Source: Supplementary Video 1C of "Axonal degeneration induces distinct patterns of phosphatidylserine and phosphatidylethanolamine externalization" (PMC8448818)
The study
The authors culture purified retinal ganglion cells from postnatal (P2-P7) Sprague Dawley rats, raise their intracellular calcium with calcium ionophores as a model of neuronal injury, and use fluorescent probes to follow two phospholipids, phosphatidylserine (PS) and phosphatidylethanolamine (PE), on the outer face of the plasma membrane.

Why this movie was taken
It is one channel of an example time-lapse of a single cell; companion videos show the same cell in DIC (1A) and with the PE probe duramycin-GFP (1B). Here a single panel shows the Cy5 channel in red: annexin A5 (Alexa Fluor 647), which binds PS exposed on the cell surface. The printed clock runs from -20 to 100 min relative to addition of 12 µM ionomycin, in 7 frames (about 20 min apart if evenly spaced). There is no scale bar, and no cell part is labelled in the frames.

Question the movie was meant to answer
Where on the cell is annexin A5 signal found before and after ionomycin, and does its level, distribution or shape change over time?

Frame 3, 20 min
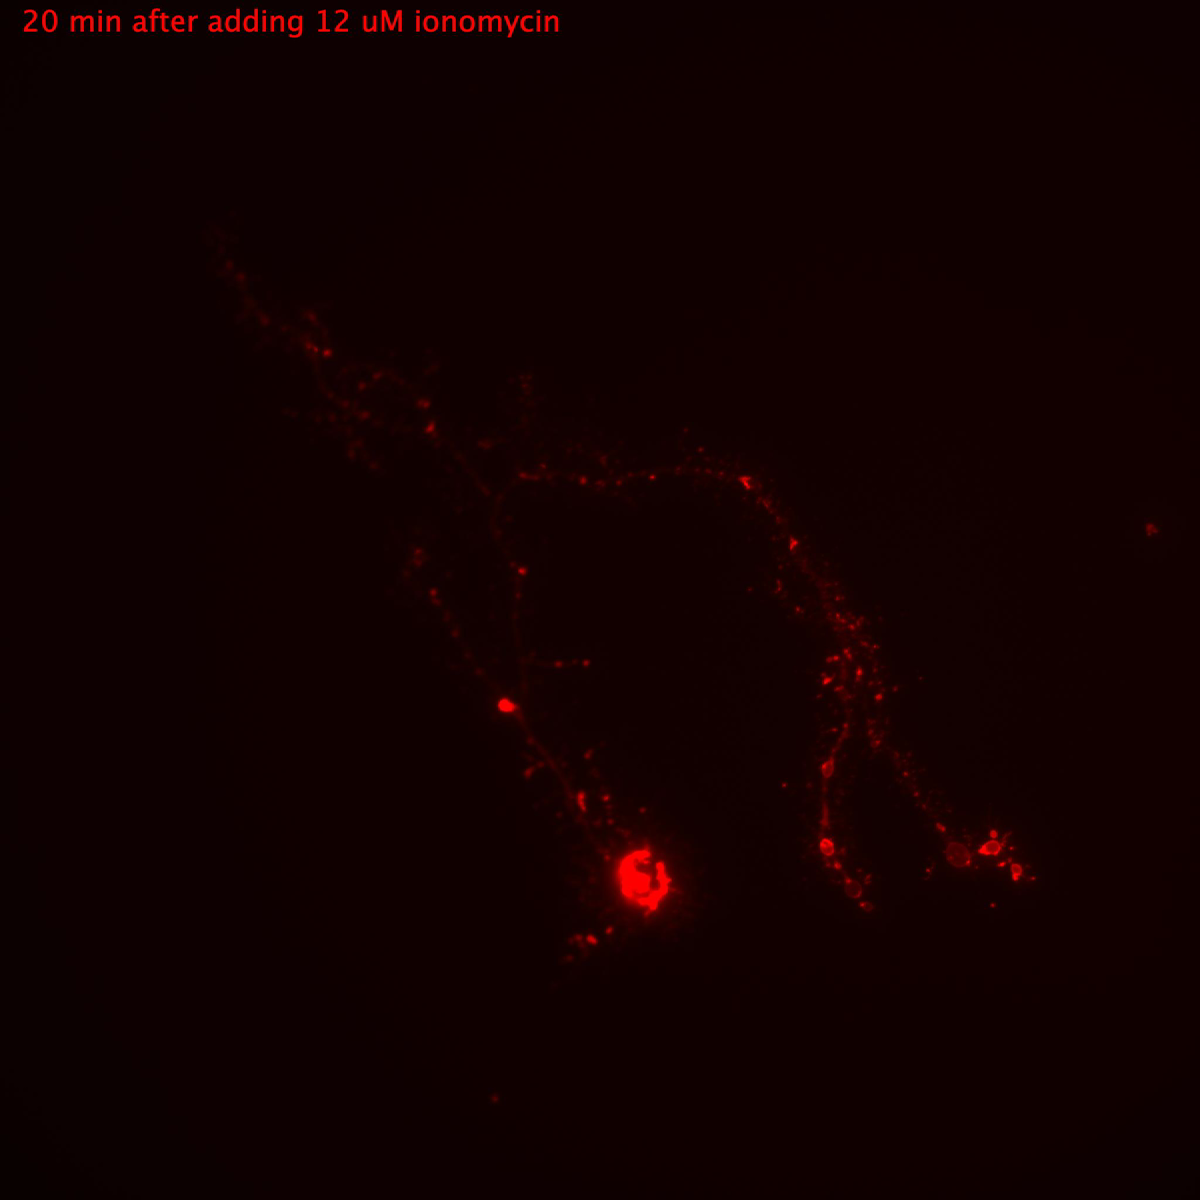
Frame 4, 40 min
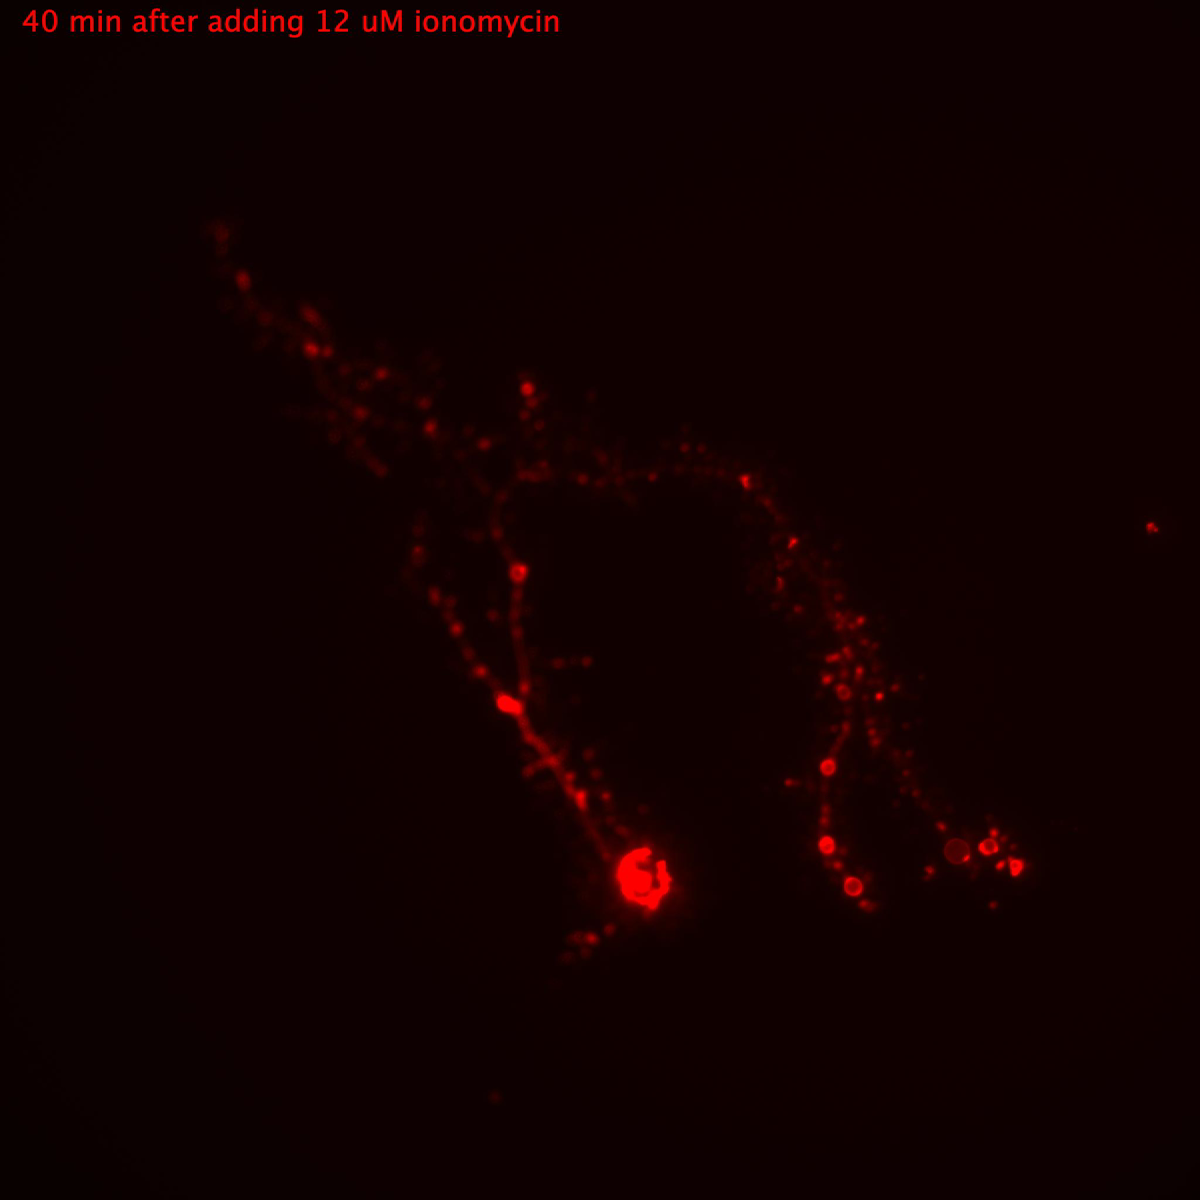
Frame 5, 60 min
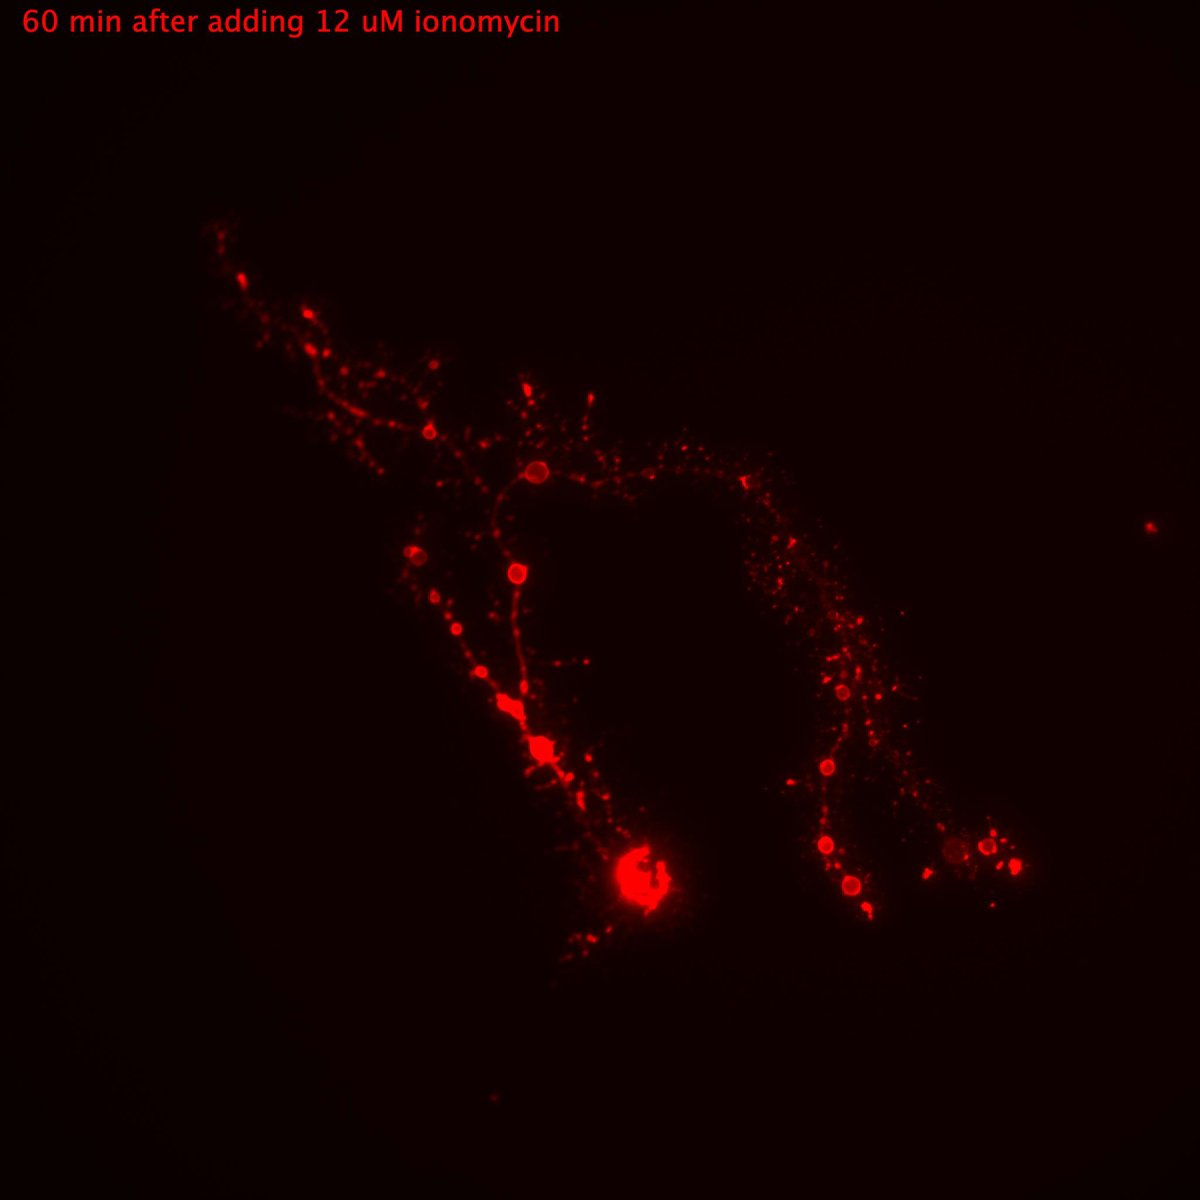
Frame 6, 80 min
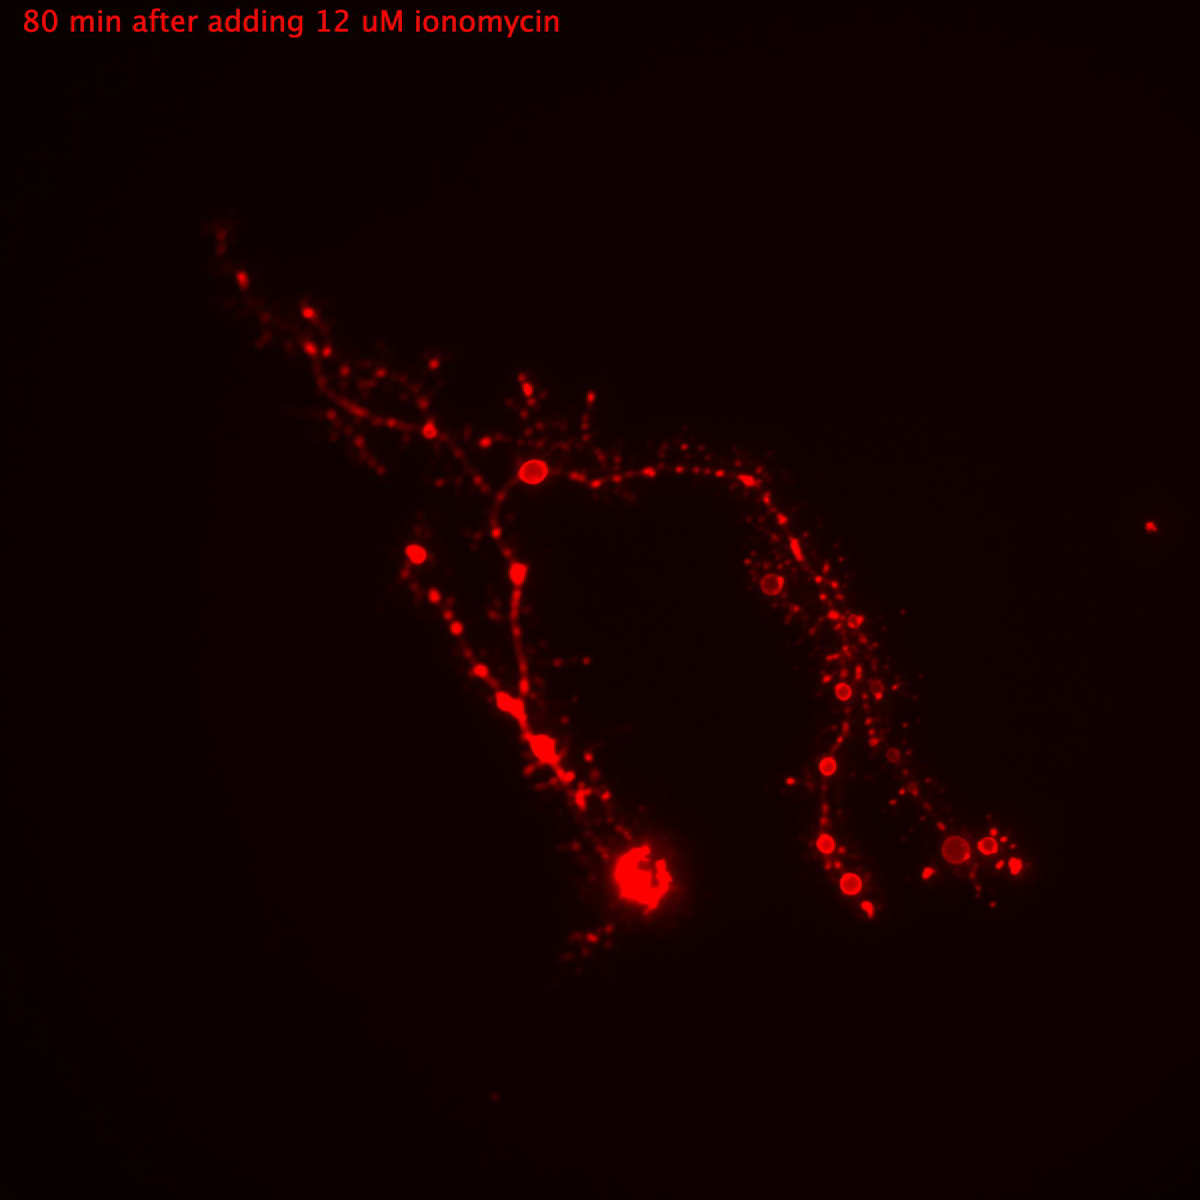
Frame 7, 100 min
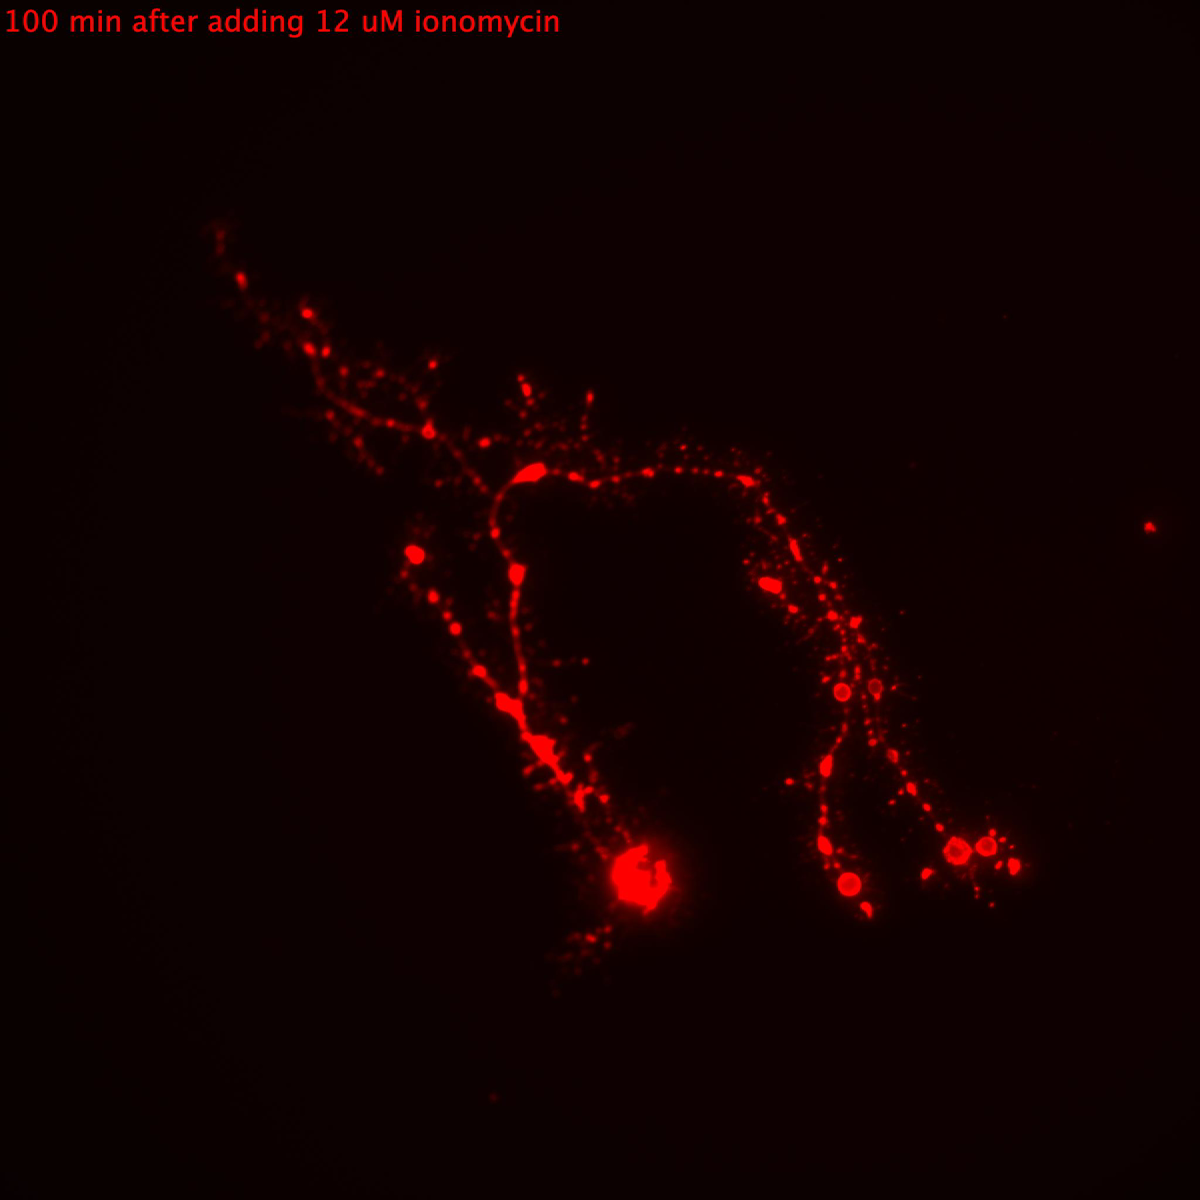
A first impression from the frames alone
Round blebs collapse one by one, and the bend bleb becomes a spindle lying along the neurite. Seen: the bend bleb is a rimmed sphere at 80 min and a filled spindle along the shaft at 100 min; the side-branch tip turns from a ring to a compact clump; beads on the inner branch taper, while neighbouring blebs remain round. Inference: each bleb fails independently. The axis-aligned remnant suggests a core or residual tension running through the swelling, with membrane falling back onto it. The deflation may be rupture or fluid loss.

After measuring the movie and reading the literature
Axon blebs deflate into remnants along the axon
In one injured retinal nerve cell, 9 of 13 balloon-like swellings on the axon lost their round shape at different times while others stayed round, and the 8 measurable remnants lay roughly along the original axon; the cause was not tested.

No test of cause could be run here: there is no dye, cytosolic marker, cytoskeletal or adhesion label, and frames are 20 min apart. What follows is one cell and 13 blebs.

When ionomycin raises calcium in a retinal ganglion cell, its axon forms round swellings that bind annexin A5. The first reader saw some become compact or spindle-shaped between 80 and 100 min. That is correct. The bend bleb goes from aspect ratio 1.26 to 2.18 and two inner beads from about 1.2 to 1.8-1.9, while the lowest inner bleb stays at 1.05-1.06. DIC shows the same spheres shrinking to granular remnants, so focus, drift (at most about 2 px) and clipping do not explain it. In all, 9 of 13 blebs lost their round outline, 2 of them already by 80 min; 3 stayed round and 1 was ambiguous.

Asynchrony is therefore seen; independence is not shown, since 7 of the 9 fell in one interval. Eight of eight measurable remnants lay within 19 degrees of the neurite, but inflated blebs shared a weak alignment and one outer bead did not elongate further.

I tested whether PE marks stay put while the PS-labelled membrane collapses. At the bend they do (PE 0.97, PS 0.81). Across 9 collapses the result is mixed: median PE 0.95 against 0.98 without collapse (p=0.095), and PE clearly changed at inner_mid (0.56) and side_tip (0.88). Fixed PE anchors are thus a possibility for some shaft blebs, not a rule. No internal strand is visible in the descending-arm sphere, but DIC could miss a thin core. Core, tension and tethered ends all remain open; tethering is the simplest.

Rupture is plausible but unproven. Two weakly labelled blebs brightened 1.5-2-fold on collapse; the bend and inner_mid did not, and a round bleb brightened too. Rupture with dextran entry is documented in axotomised sympathetic axons (PMC7508847). Loss of fluid without rupture remains possible.

The source paper already reports the main result: 42 of 220 blebs collapsed, half of these by 80 min and three quarters by 100 min, losing rim and circularity and leaving a smaller, uniformly stained bead. Fig. 2F-H plots the late fall in minor axis and rise in aspect ratio. Figs 1 and 3 and the supplement add no collapse geometry. Only the alignment of the remnants is left undescribed, and a tethered balloon losing volume would predict it. Interest is low.

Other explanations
1) Surviving cytoskeletal core or residual tension (first reader): fits the alignment; no strand is visible inside the one clear sphere examined closely (descending arm, DIC, 60 min), but DIC can miss a thin core and there is no label; about 0.35, and untested. 2) Focus change or rotation: against it, DIC shape change with small drift and similar focus; <0.03. 3) Display clipping: adds to the filled look, cannot remove a DIC sphere; <0.02. 4) Fluid loss without rupture: not excluded at 20-min sampling; about 0.35. 5) Shared late trigger (handling, illumination, duramycin, general membrane failure): 7 of 9 collapses fall in one interval, which speaks for it; the two earlier ones and neighbours with different fates (inner_hi and inner_mid collapse, inner_low does not) speak against a simple synchronous event; about 0.3. Independence of each bleb is not shown. Probabilities overlap because causes of volume loss and of shape are separate questions.

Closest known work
Nearest: PMC8448818 (source, opened): same collapse, timing, ring-to-uniform PS and loss of circularity; differs only in not describing remnant alignment. PMC7508847 (opened, passages): axonal spheroids on injured mouse sympathetic axons rupture and admit dextran, more often at later times regardless of size; differs in injury (axotomy) and in measuring permeability, not remnant shape. PMC11581001 (opened, passages): spheroids shrink, break down or vanish uniformly and expose PS; zebrafish nerve injury, Schwann cell focus; in culture shrinking was rare (5.5%). PMC8612704 (opened, passages): PS exposure then loss of membrane integrity with timing varying between axons; no bleb geometry. Left as new: only the axis alignment of 8 remnants in one cell, which simple tethering would predict.

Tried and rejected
Claim that PE marks stay fixed in every collapse: dropped after a check (PE changed at inner_mid and side_tip; the descending-arm value 0.87 equals my 3-px-shift control there; spot matching failed for term_big, 6.6 px despite correlation 0.98). A check, which allowed a best local shift, hid part of this and already gave inner_mid PE 0.80 below PS 0.93. Angle alone as evidence of collapse: rejected, inflated blebs share it. Thresholded annexin area: unreliable from clipping and merging. Summed annexin as a universal rupture signal: inconsistent. PE rise at 80 min: also in round blebs. Searches for a surviving core in collapsed blebs: no direct match in titles and openings.

